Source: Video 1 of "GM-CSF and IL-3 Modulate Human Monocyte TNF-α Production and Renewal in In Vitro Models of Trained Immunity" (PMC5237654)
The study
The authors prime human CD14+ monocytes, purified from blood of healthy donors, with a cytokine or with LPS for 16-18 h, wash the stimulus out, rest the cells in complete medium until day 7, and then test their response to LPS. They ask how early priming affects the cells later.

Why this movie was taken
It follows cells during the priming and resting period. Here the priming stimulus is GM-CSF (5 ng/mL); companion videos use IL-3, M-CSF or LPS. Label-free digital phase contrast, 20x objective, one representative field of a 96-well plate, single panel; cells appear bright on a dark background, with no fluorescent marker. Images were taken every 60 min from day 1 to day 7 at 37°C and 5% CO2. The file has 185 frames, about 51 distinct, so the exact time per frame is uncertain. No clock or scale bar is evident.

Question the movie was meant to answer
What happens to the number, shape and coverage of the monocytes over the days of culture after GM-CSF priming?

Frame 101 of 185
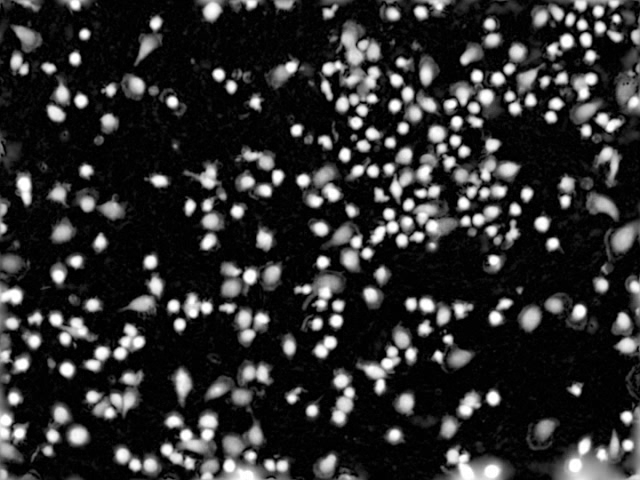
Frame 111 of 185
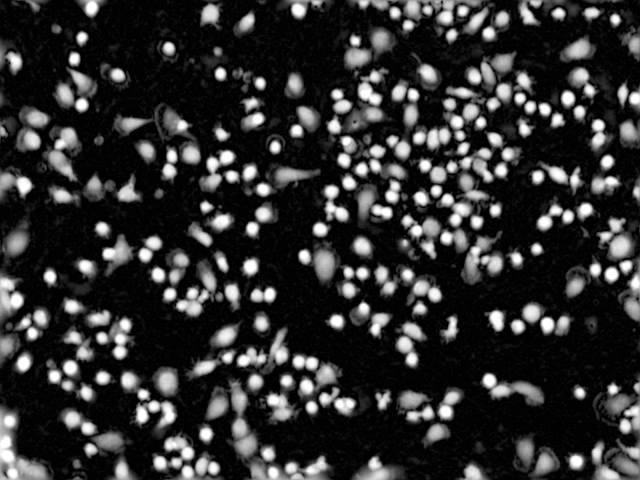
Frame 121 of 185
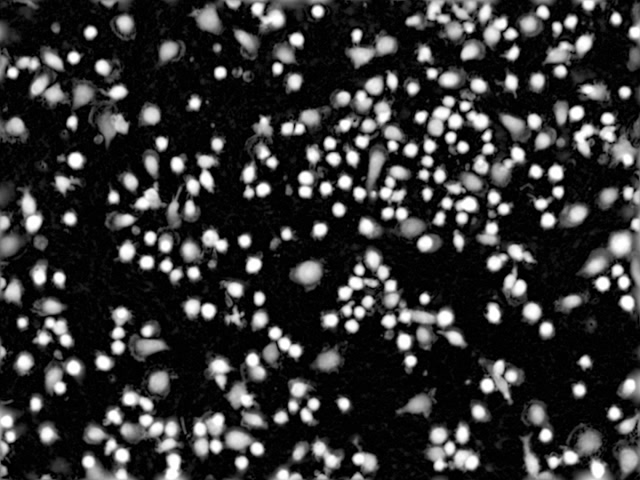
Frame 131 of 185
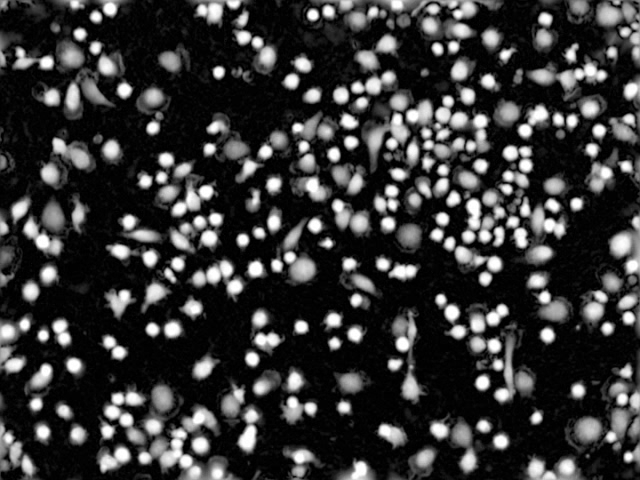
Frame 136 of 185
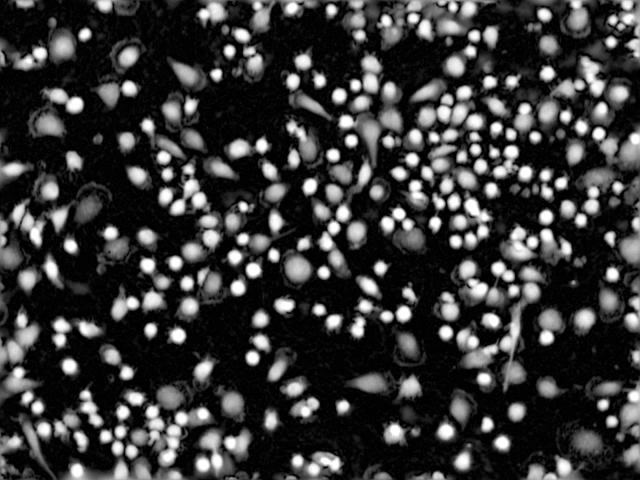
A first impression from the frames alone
Two sharply different cell states coexist to the end: small, round compact cells and large, dim, fringed cells. Seen: from about frame 101, and very clearly at frames 161-181, compact round cells of similar size sit directly beside broad, low-contrast cells with thin rims. Cells sharing the same medium and plastic therefore do not converge on one form. Inference: GM-CSF priming may split the population into a slow-maturing or dividing pool and a macrophage-like pool. Alternatives are donor subsets (classical versus intermediate monocytes), residual lymphocytes, or one cell type cycling between rounded and spread states. The distinction matters because a day-7 LPS response would average over both.

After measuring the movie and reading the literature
Compact and flat cells coexist, without clear gap
After an early GM-CSF pulse, small bright round cells and large dim flat cells sit side by side to the end of the film with no consistent gap in size between them, and the same mix appears in the IL-3 and M-CSF films, so uneven maturation is the likelier reading, although two overlapping kinds of cell cannot be excluded.

First, what cannot be decided. Whether compact and flat cells are two kinds or two moments of one kind needs tracking at the original 60 min interval and staining at day 7. The file keeps only 37 distinct frames, about 4 h apart (inference), has no marker, and there is no unprimed movie.

Monocytes on plastic enlarge and flatten as they become macrophages. Here they do so unevenly. At frame 50 only 2 of 204 cells were broad and dim; at frame 181, 85 of 315 were, while compact bright cells fell from 165 of 287 at frame 101 to 66 of 315. Both forms touch one another to the end. That part of the observation holds.

A sharp division does not. At frame 181, of 297 cells without debris, 66 were compact, 83 broad, and 145 were mid-size or large but bright. A single size peak was rejected in only 1 of 17 late GM-CSF frames. Two results temper this. The IL-3 movie rejected a single peak in 4 of 17 frames, and the test would miss most mixtures closer than 3 SD, or 30:70 mixtures at 3 SD. Brightness clipping also blurs the compact end. Overlapping pools are therefore not excluded.

Form is held over one step: compact-to-compact links numbered 392 against 83 by chance, broad-to-broad 100 against 17, and direct exchange did not exceed chance. This speaks against rapid flipping and suits either graded spreading or two pools. Slower exchange is possible: 15 of 164 chains went compact to broad and 14 of 164 the other way, with some mislinks.

The mix also appears in the IL-3 and M-CSF fields, but not in LPS. The M-CSF field began with 101 cells and ended with 104, so coexistence does not require net expansion. Compact cells showed only weak clustering in the main movie (z 0.7-1.8), neither proving nor excluding clones.

I favour uneven, graded spreading (about 60%) over two pools (about 25%). Both are inferences.

The paper plots confluency (Figures 5-7, S10), which combines number with spreading; Figure 5G shows mixed cell sizes without comment. Nearest in print, PMC4510452 reports round and spindle macrophages coexisting in one plate at day 7. What remains new is small: the time course of a compact/flat mix after a cytokine pulse. The practical caution is that bulk day-7 measurements average over cells at different degrees of spreading.

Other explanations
Two pools (donor subsets, or a dividing compact pool and a resting flat pool), about 25%: for, persistence over one step (CC 392 against 83, BB 100 against 17), two-peaked IL-3 frames, known proliferative monocyte subset; in the main movie like-sized neighbours at 25-50 px are weakly positive in all 4 frames (z 0.7, 1.8, 1.6, 1.1), never above 2, while IL-3 reaches z 2.2 at one frame and 2.5 and 2.0 at under 20 px. Against, no consistent gap in GM-CSF, and coexistence in M-CSF without net expansion; neither excludes it. One type cycling rapidly between the extremes, about 8%: direct C-B links do not exceed chance; slower cycling through intermediates stays open, as 15 of 164 chains go compact to broad and 14 of 164 broad to compact, partly mislinks. Residual lymphocytes as the compact cells, about 4%: preparation >95% CD14+, and 66 of 297 compact is more than that allows unless they multiplied. Imaging artefact, about 3%: clipping and overlap distort size, but both forms are visible in three movies.

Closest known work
Nearest: PMC4510452 (opened): human monocytes differentiated 7 days, two dominant morphotypes (round, spindle) coexisting about 1:1 in one plate with distinct proteomes. Same: two forms under one medium at day 7. Differs: autologous serum, no cytokine pulse, round/spindle instead of compact/flat. PMC6581961 (opened): same morphotypes plus an undefined class, altered in coronary patients. PMC2688256 (opened): a small proportion of CD14+ monocytes proliferates in vitro; bears on the dividing-pool rival, not defined by shape there. PMC12662012 (opened): GM-CSF yields predominantly round, spread cells, M-CSF elongated ones; no split within the dish noted. PMC7839219 and PMC7018708: abstracts only, on emerging macrophage heterogeneity and density-dependent bimodal activation. Left as new: only the time course of the compact/flat mix after a GM-CSF pulse in one field, and its persistence over one step.

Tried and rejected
My first draft said that in-between cells were the largest group (151 of 315). Splitting them shows 62 mid-size and 83 large bright among 297, so that claim is dropped; in M-CSF at frame 181 the broad class (46 of 104) exceeded all others. I also dropped 'unimodal' as a general statement because of the IL-3 frames, and the claim that exchange runs through intermediates: those links exceed chance modestly (for example Bm 68 against 40), consistent with it but sensitive to thresholds. Bimodality of area, brightness and a combined score: no consistent result in GM-CSF. Clustering: weak, not significant in the main movie. Division and long-term fate: not testable at about 4 h per step in a crowded field.

